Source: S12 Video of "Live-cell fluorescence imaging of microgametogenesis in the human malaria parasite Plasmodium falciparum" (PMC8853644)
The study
The authors develop a widefield live-imaging workflow, using commercial dyes, to follow how a P. falciparum male gametocyte turns into flagellated male gametes (microgametes) after activation. Cultured mature NF54 gametocytes are labelled at 37°C, then activated at room temperature in xanthurenic-acid-containing ookinete medium on the microscope.

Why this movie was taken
It is one of several examples of the last stage, exflagellation, which occurs from about 15 min after activation. No drug is mentioned for this movie. One panel, one colour: SiR-tubulin (magenta), a docetaxel-based dye that binds microtubules, including those of the axonemes. The host red cell membrane and DNA are not shown. Each frame is a single optical plane (100x oil objective), not a projection, so parts moving out of focus can fade or vanish. Frames were taken with no delay between them; the exact interval is not stated, and no clock or scale bar is visible in the first and last frames.

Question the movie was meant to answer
How are the labelled microtubule structures arranged during exflagellation, and how, if at all, do their position, shape and motion change?

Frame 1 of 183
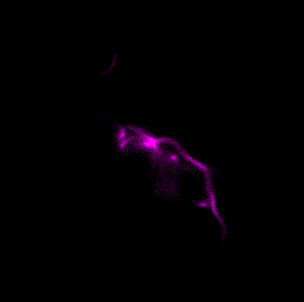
The subject is a *P. falciparum* male gametocyte in exflagellation, the last step of making sperm-like microgametes. After activation, as known from other work, the cell replicates its genome three times within minutes while basal bodies template up to eight axonemes in the cytoplasm. Dynein then drives these axonemes to beat, and each normally swims out through the parasite surface basal body first, wrapped in plasma membrane and towing a haploid nucleus (PMC8789139, PMC4441282), before the gamete breaks free of the residual body. SiR-tubulin reports only the microtubules, so the movie tests how the axonemes are arranged and whether they bend, shift or detach. It does not mark basal bodies, so "basal", "root" and "proximal" in these notes mean only nearest the cell body; if the usual order holds, the basal body is at the outer tip.

The cell already appears to be exflagellating: a long, strongly labelled process leaves the cell body on one side, and a much fainter, curved one extends from the opposite end, probably partly out of the focal plane. The long process bends sharply and carries a short side branch, so it may contain more than one axoneme, or a second may cross it. Within the body, a bright focus where the process joins probably marks overlapping or bundled axonemes, with further short segments at the far end suggesting others still inside. The diffuse signal beside it could be unpolymerised dye background or out-of-focus microtubules. Beating cannot be judged from one frame.

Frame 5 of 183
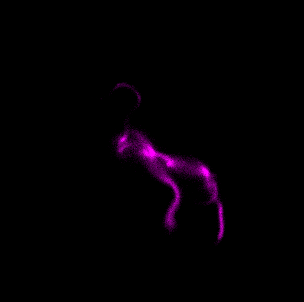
The emerged axonemes are beating, and they swing the cell body that holds them. From frame to frame the long process changes from a sharp kink to a smooth arc to an S-shape and back to a bend, and the faint process at the opposite pole swings round into a tight hook. Most bending lies in the free lengths, but the body moves too: the short segments at the far end barely shift while the bright basal focus swings by about a third of the distance between them, turning the body by roughly 14 degrees. Bends that re-form this quickly fit dynein sliding neighbouring doublets, as known from other flagella, better than microtubule growth.

A third process now runs from near the same focus, thick, curved along its length and with a blurred tip. It appears at nearly full length between consecutive frames, so it probably swung toward the focal plane rather than newly emerging. The diffuse signal I noted there earlier was therefore more likely this axoneme out of focus than unpolymerised dye. The side branch persists but fades, consistent with a second axoneme running with the long one. None has detached.

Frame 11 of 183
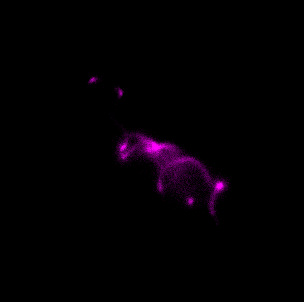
The free axonemes keep beating, and the beat carries them through the focal plane as well as across it. The process at the opposite pole hooks, flips to the other side, then returns to nearly its earlier hook, as cyclic bending would predict, before showing only two separate spots. These are probably where one out-of-plane axoneme crosses the plane, not fragments. The thick third process vanishes, and thinner curved pieces and an isolated spot appear in the same region; these could be the same axoneme crossing the plane, or another one.

Along the long process, bright spots mostly shift outward between frames, possibly bends travelling away from the body, although the unknown frame interval could disguise the true direction. Midway through, two strands separate near the body and converge farther out, strengthening the case for at least two axonemes there. The beat also rocks the body, which turns one way, back again, and then by about 20 degrees between the last two frames. It produces no clear release or further emergence.

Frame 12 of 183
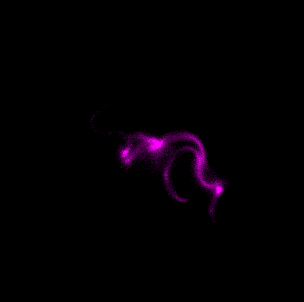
The axonemes go on beating, and this beat both pivots the body and brings more of them into the focal plane. The long process changes from a broad arch into a tighter S-bend, while the basal focus rises and the internal segments at the far pole drop, turning the body by about 16 degrees in this one step. At the opposite pole, the two isolated spots give way to one faint, continuous wave leading back to the body, supporting a single axoneme crossing the plane.

The thin third process now forms a nearly complete hook, its tip close to the earlier lone spot, which was therefore probably part of it. Its other end visibly merges into the descending limb of the long process, so my earlier placing of its origin near the basal focus is uncertain. It may be a second axoneme running alongside the first and then diverging, or merely crossing it, and it may not be the thick process seen earlier. The bright spot farther out stays almost still despite the reshaping, so it is possibly a persistent overlap or tethering point rather than a travelling bend. No release is visible.

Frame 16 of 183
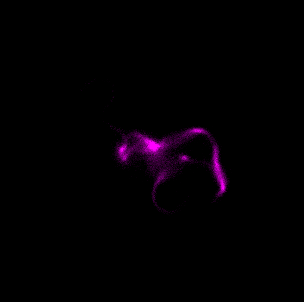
The axonemes still beat from a fixed base, and the long process now shows what looks like a bend wave passing along it. Its bright spot reappears close to the body, then steps outward to the distal limb over the next frames, while another bright stretch forms at the arch's crest. A bend that turns the axoneme steeply through the focal plane would stack SiR-tubulin signal this way. This makes my idea of a persistent overlap or tether unlikely, although sparse sampling could still disguise the wave's true direction and rate.

The hooked third process stays joined to the distal limb by a continuous strand even when the proximal arch blurs out of focus. That favours a second axoneme running beside the first and diverging over a chance crossing. It then breaks into a spot and curved pieces, probably as its own bends leave the plane. The opposite axoneme repeats its hook and spots before fading. The basal focus and internal segments hold position, and no gamete separates.

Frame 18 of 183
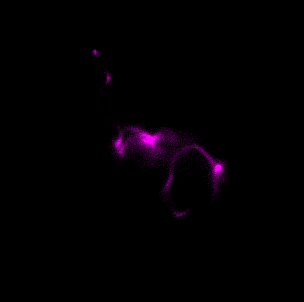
The axonemes keep beating, and the long process again appears to pass a bend outward. Its brightest stretch lies at the arch's crest, then forms a compact spot at the shoulder, then moves down the distal limb while the proximal arch blurs out of focus. This would suit a wave running from the body toward the free end, though sparse sampling could still mislead. If the outer tip carries the basal body, as in other Plasmodium work, such a wave would be travelling toward the basal body, so its direction should not be taken as settled. The spot finally sits where the two strands part, so overlapping axonemes may add to its SiR-tubulin signal.

The third process resolves from pieces into one strand from the distal limb, first a low arch, then a steep one descending toward a separate hooked tip. Continuity across such different shapes strengthens the case for a second axoneme diverging from the first. The opposite axoneme also reappears as an arc, then two spots on a faint wave.

The basal focus and internal segments shift together by about a quarter of the distance between them, so the beat probably carries the body as a unit, although drift is possible. No gamete separates.

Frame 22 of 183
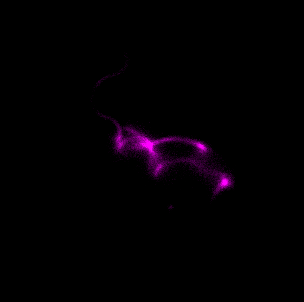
The axonemes keep beating, and the long process carries what looks like two bends at once. A compact spot at the shoulder moves to the distal end by the last frame as another bright stretch forms behind it on the proximal arch, as expected if successive bends pass along one axoneme. Their order suggests outward travel, but the sampling does not fix it. The opposite axoneme goes from two spots to a detached-looking arc and then a continuous S-wave, firmly supporting one axoneme weaving through the plane.

The third process briefly lies almost wholly in focus, from the distal limb to its hooked tip, before leaving a short segment and a lone spot. That stretch alone roughly matches the long process's visible length, so my idea that it ran from the body beside the first axoneme and diverged now looks doubtful. It may instead be a separate axoneme caught or stuck along the distal limb; a blurred branch descending from the basal focus is another possible origin. No gamete separates.

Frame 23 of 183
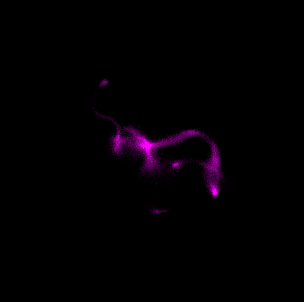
The axonemes keep beating, and along the long process both bends seem to have moved outward. The shoulder spot gives way to a bright stretch down the distal limb, and the distal spot shifts to about where the faint tail had ended, while a new crest forms on the proximal arch. This fits repeated waves running away from the body, though one interval cannot exclude a change of focus or a fast wave the other way. The distal limb is broad and narrows toward that spot, with the faint lower strand joining its side, as expected if two axonemes converge there.

The bright segment beside the blurred basal branch becomes a spot farther from the body, toward the distal limb, still on the faint lower strand. That strand may therefore reach the body side as well as the limb, but a dim gap separates it from the branch, so its attachment is unclear. The opposite axoneme keeps its proximal curve while its outer part condenses to a spot, probably turning through the plane. No gamete separates.

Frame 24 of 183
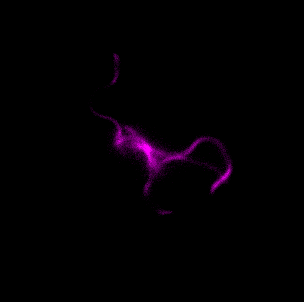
The axonemes keep beating, and the long process now carries a clear outward-moving bend: its crest lies farther from the body and is tighter, while an opposite bend has formed behind it near the base. The distal limb sharpens and its end hooks inward, replacing the compact spot with a bright stretch lying in the plane. Alternating bends of this kind are what dynein sliding on opposite sides of an axoneme should produce.

The basal branch comes into focus as a tapering strand that points, across a dim gap, to the separate hooked tip, so that tip probably belongs to an axoneme rooted in the body. The faint strand instead spans from the proximal process to its distal limb, and the lone spot beside the branch is gone. I therefore probably merged two axonemes into one "third process".

The opposite axoneme's outer spot opens into an arc, restoring its S-shape. The basal focus elongates toward the branch but stays near its position, and no gamete separates.

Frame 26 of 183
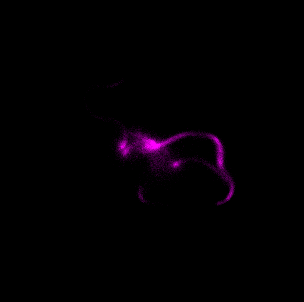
The axonemes keep beating, and this beat pulls two of them apart while swinging the body back. The faint strand lifts clear of the long process's proximal part and ends beside the body in a short segment, which then condenses to a spot, probably where it turns steeply through the plane. My reading that this strand starts on the long process was therefore probably wrong: the two overlapped there. Haze links its inner end to the basal focus, suggesting a second body-rooted axoneme that meets the first only distally.

The long process loses its trough near the body and becomes a broad arch with a tighter, farther shoulder, as an outward-moving bend predicts, and the body turns by nearly 20 degrees in the same step. Beyond their junction, however, the lower strand runs smoothly into the terminal hook, so that hook may belong to the second axoneme.

The basal branch blurs while the separate tip shrinks to a spot, then reappears nearer the branch, leaving its root unresolved. The opposite axoneme swings its outer arc sideways and fades with its proximal curve retained, probably defocusing. No gamete separates.

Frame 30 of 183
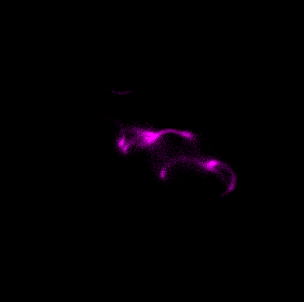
The axonemes keep beating, but along the long process this interval does not show a simple bend moving outward. Its focused arch shortens back toward the body as its limb blurs away, probably tilting out of the plane. A bright spot meanwhile persists where it meets the lower strand, and the terminal hook barely changes shape. I therefore rejected an overlap or tether there too firmly: two axonemes may be crossing or stuck at this point.

The lower strand's inner part swings widely, once arching from near the junction almost to where the hooked tip lay, then curving away from the body. My split of the "third process" into two axonemes now looks doubtful, and a body root for this strand less secure, though haze still reaches the basal focus.

The opposite axoneme's outer part whips outward and back. The basal focus shifts more than the internal segments, suggesting the beat pivots the body slightly. No gamete separates.

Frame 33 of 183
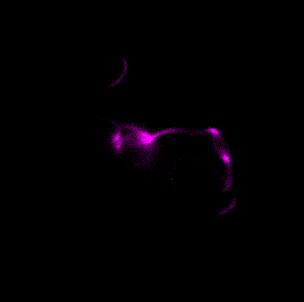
The axonemes keep beating, and a second axoneme's thin end now shows itself beyond the long process. From the end of the terminal hook a faint tail swings out away from the body, then appears as a separate arc just past the limb. It probably belongs to the lower strand, which would then run along the limb and past its end, although an out-of-plane continuation of the limb is possible.

The long process regains a strong outward bend: its short arch reappears as a nearly straight shaft with a tight shoulder farther from the body, then holds that shape as the limb below sharpens. The shift comes within one frame step, so the limb probably tilted back into focus rather than grew. The bright junction persists but moves outward with the limb, suggesting a moving overlap or contact between axonemes.

The lower strand's inner end opens into a faint C that curls away from the body, then nearly fades out of focus. That looks like a free end, so I now doubt the body root I proposed. The opposite axoneme's outer part whips outward and holds its arc, while the basal focus and internal segments shift together toward that pole, consistent with the beat tugging the body, or with drift.

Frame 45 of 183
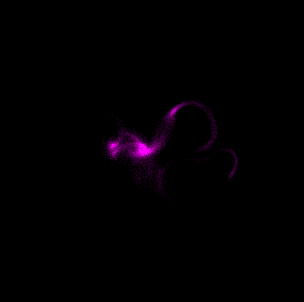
The lower axoneme comes free of the long process and can be followed end to end. First its thin outer tail whips far beyond the long limb, and then the whole filament lies in view: one end curls away from the body, the middle arches below it, and the other end beats well past the limb. Its traced length, about that of the long axoneme from body to tip, and a dark gap on its body side suggest one complete axoneme with neither end in the body, so it is probably a gamete that had already left, although a hidden membrane tether is possible. The bright junction is gone, so the two had been touching or crossing rather than permanently stuck.

The long process's beat meanwhile grows wider: its shaft drops out of focus, rises steeply into a tall arch, and its limb curls back toward the body. Bright spots form at the shoulder and then farther out, as outward-moving bends would, although the sampling may hide whole beats. In the last frames the arch changes little.

The opposite axoneme, which had been whipping at every frame, curls into a nearly closed loop and then hardly changes, so it seems to have slowed rather than only left focus. A blurred branch from the basal focus swings beneath the body. The body rocks with the rising arch.

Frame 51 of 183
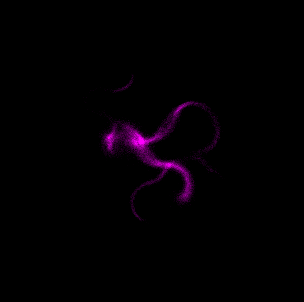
The axonemes now beat independently: the long process almost stalls, holding its tall arch and barely moving its shoulder, while its neighbours change shape at every frame. The cell is therefore not simply pausing, and dynein activity is probably controlled axoneme by axoneme, although sampling in step with the beat could mimic a stall.

The basal branch whips through the focal plane as a blurred stub and detached segments, then comes into focus as a thick, hooked process continuous with the basal focus. This confirms a body-rooted axoneme, or bundle; such abrupt lengthening fits refocusing better than emergence.

The lower strand arches beneath the basal focus, then crosses this branch at a bright overlap, with one thin end curling away from the body and the other fading beyond the long process. I probably confused its root with the branch's; it could be an already free gamete, though an out-of-focus attachment remains possible. The opposite axoneme's outer arc reappears and holds, while the body shifts slightly away from the branch, by recoil or drift. No separation is seen happening.

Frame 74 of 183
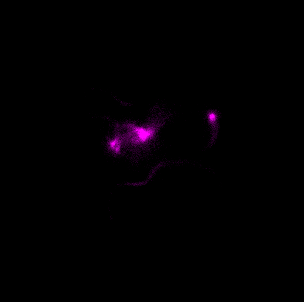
The long process stays stalled through most of this interval, holding its tall arch for some 25 consecutive frames while the lower axoneme reshapes at almost every one. Such persistence rules out sampling in step with the beat. The opposite axoneme also keeps the same faint hooked loop, with only its outer end flicking, so two of the attached axonemes have now slowed. That could reflect control axoneme by axoneme, a held far end, falling energy supply or light damage.

The long process's proximal shaft gradually blurs, then abruptly leaves only haze near the body and a spot with a short limb far out. The limb lies almost where it was, so the proximal part probably tilted out of plane rather than the axoneme breaking or being released. The basal focus and internal segments shift in opposite directions at that moment, turning the body by about 20 degrees, which suggests it pivots under the load.

The basal branch collapses into blur, probably defocused. The lower axoneme goes from a wave beneath the body to pieces to a long S-wave, separated from the body by a dark gap, with its inner end curling away and its outer end passing the limb tip. This strengthens the free-gamete idea, but it stays alongside and an out-of-focus tether is not excluded. No detachment is seen happening.

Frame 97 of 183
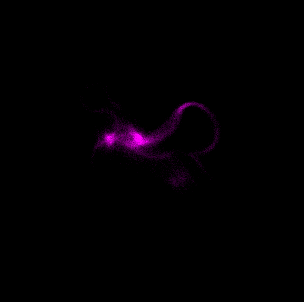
The long axoneme is intact and still rooted in the body: one frame later its shaft is back as a continuous process from the basal focus through the arch to the distal limb, confirming that its disappearance was defocusing, not release. The shaft tilts out of focus once more within a few frames and returns, so this is probably a slow stroke. It then straightens, broadens into an arch and sags near the body into an S-bend, while the limb barely moves. Dynein is therefore still reshaping the proximal part, and distal adhesion or entanglement now explains the partial stall at least as well as axoneme-specific control.

The lower axoneme whips from beside the basal focus to a wave beneath the whole body, yet its faint distal part stays near the limb's end. If it is a free gamete, it is probably held there. The body's two bright sites rotate about each other by some 20 degrees as the shaft sags, consistent with torque from the beat. A thick, blurred streak twice swings out from the basal focus, probably the body-rooted branch passing out of focus. The opposite axoneme keeps its hooked loop. No detachment is seen.

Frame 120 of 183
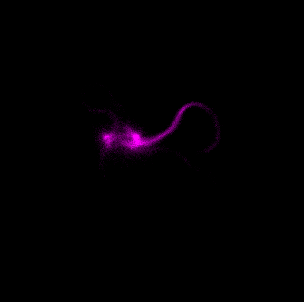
The lower axoneme keeps beating powerfully while the long axoneme stays almost stalled, so the contrast between neighbours deepens. The long one holds its S-bend and arch throughout; its shaft only narrows as it comes into focus, then broadens slightly, so the slow bending I noted has largely stopped.

Midway, the lower axoneme is traced as a thin wave well clear of the body, with one end curling away below the far pole and the other passing close to the long axoneme's limb end. This is the strongest evidence yet for a gamete whose inner end is free, probably pivoting on a distal contact with its neighbour. The short curved piece descending from the far bright site earlier, and faintly again now, is probably that inner end swinging back past the body. A transient spot with a thin tail fits it turning through the plane. An out-of-focus root remains possible.

The opposite axoneme's faint arcs and the body's bright sites shift little. No gamete is seen departing.

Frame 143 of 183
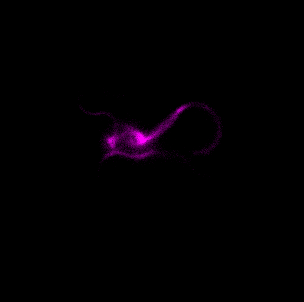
The long axoneme breaks its stall with an abrupt proximal stroke, while its distal limb stays almost in place. It first holds its S-bend, then the sag near the base deepens and blurs. The shaft leaves the focal plane and returns nearly straight from the basal focus to the arch. Its slow bending had therefore paused rather than largely stopped, as I suggested. Proximal dynein is probably still active against a held distal end, with strain building and then releasing, although a rotation of the shaft could look similar.

The body's bright sites shift together toward this axoneme as the shaft returns, so the stroke probably tugs the body, or the body drifts.

The lower axoneme refocuses as one wave beneath the body, its inner end curling away below the far bright site. This supports my reading of the short descending piece as that inner end, and a dark gap again separates most of the wave from the body. It remains alongside, so a free gamete is likely but unproven. The opposite axoneme's curve sharpens, probably by refocusing.

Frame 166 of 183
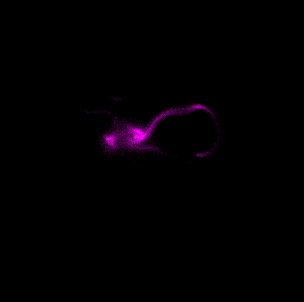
The long axoneme reverses its proximal bend while its distal limb stays nearly in place. The shaft first sags toward the lower axoneme and tightens at the shoulder, then leaves the focal plane, and returns gradually bowed the opposite way. This resembles the previous stroke, so I now think it is a slow, recurrent beat rather than a single release of strain. Dynein could produce it by switching sides in a three-dimensional beat, although a bent shaft rotating about its axis would look similar. Little bending passes the arch, as expected if the far end is held or the dyneins there are weakly active.

The limb's tip sharpens into a distinct end, with the lower axoneme's faint distal part passing at a gap. This weakens entanglement between them; an unlabelled red cell or the glass could instead hold the tip.

The lower axoneme has slowed as well: for several frames at a time it keeps the same wave beneath the body, then shifts or blurs briefly and returns. The opposite axoneme holds its hooked loop, with only its outer end flicking in and out of focus. All the axonemes in view are therefore beating much less than at the start, which points to a shared decline, perhaps in energy supply or from light damage, rather than only to a held tip. No gamete is seen departing.

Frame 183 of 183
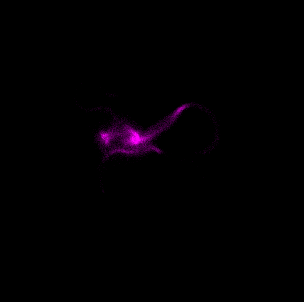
The long axoneme swings back through its slow beat, supporting a recurrent stroke whose distal part barely takes part. Its bowed shaft steepens briefly, straightens, then begins to sag again, while the distal limb keeps nearly the same curve as it fades, probably by tilting out of focus. Dynein sliding has probably switched sides near the body, though a bent shaft rotating about its axis remains possible. As the shaft straightens, the body's two bright sites move away from it and rotate by about 15 degrees, as expected if it pushes against a held far end; drift could add to this.

The lower axoneme moves only a little: it blurs, refocuses as a wave beneath the body that keeps much the same form, and ends with a thin tail curling away below the far pole. That again suggests a free inner end. A short bright segment at the other end of the wave, near the basal focus, is probably this axoneme turning through the plane, since bright spots have formed there before, though a crossing branch is possible. The opposite axoneme still holds its loop. The movie closes with exflagellation incomplete: the long axoneme still attached, all beating reduced, and no gamete seen departing.

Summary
This activated male gametocyte is exflagellating: several axonemes beat outside a compact body, and the beating winds down during the recording. Times can only be given as frames, because the interval is unknown. In other work axonemes swim out basal body first (PMC8789139, PMC4441282), so the attached end here is probably not the basal-body end; the movie does not mark it. At frame 1 a long axoneme already extends from the basal focus and a fainter one from the opposite pole. Through about frame 30 the free lengths re-bend at every frame, probably by dynein-driven doublet sliding, and rock the body over some 40 degrees. The axonemes then slow one after another: the opposite one settles into a hooked loop by about frames 35–40, the long one into a tall arch by about frame 45, and a lower one keeps whipping until roughly frame 110 before it too changes little. The long axoneme's shaft still makes slow strokes (frames 72–82, 132–138, 149–183); it nearly vanishes at frames 73–74 but is whole at frame 75, so it had tilted out of focus. The movie ends with exflagellation incomplete and no departure seen.

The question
Partly answered. The axonemes are arranged around a compact body with two persistent bright sites: the long axoneme and a shorter-looking, usually blurred branch leave one (frame 51), and another axoneme extends from the opposite pole (frames 1, 30, 183). A lower axoneme lies alongside. It parts from the long one around frames 31–39, and is then traced end to end outside the body (frames 42, 73, 109) with about the same length as the long axoneme. Shape and motion change clearly: fast re-bending at first (1–44), then a nearly fixed arch and loop with slow strokes near the body. The body shifts and rotates, by less as the beating slows. Axoneme number and new emergence remain unresolved, because a single plane loses parts that tilt away (18, 74). Beat frequency and true wave direction cannot be measured without the frame interval.

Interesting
First, beating declines in every axoneme, though not together. Frame-to-frame change falls by about three-quarters, and the same measure falls by half to three-quarters in three other SiR-tubulin recordings from this study, so a held tip alone is unlikely to explain it. Falling energy supply is one candidate, since glycolysis is probably the only energy source for the beat (PMC4150949); ageing, dye binding or light damage are others. I am confident of the decline, not the cause. Shorter light exposure, or imaging in pulses, would test light damage.

Second, the long axoneme's late strokes stay mostly near the body (frames 143–183). Dyneins farther out may be weak, or adhesion of the tip may block bending; rotation of a bent shaft could also look similar. My confidence is moderate to low. Three-dimensional curvature tracking with a basal-body marker, on adhesive versus non-adhesive surfaces, would test it.

Third, the lower axoneme is probably a gamete that had already left the body but stays beside it, perhaps held near the long axoneme's tip by a red cell or residual membrane. Both its ends lie outside the body when it is in focus (frames 39–44, 73, 109, 122). My confidence is moderate, because a membrane tether would not be visible. Membrane, DNA and basal-body markers would show whether it is separate and carries a nucleus.

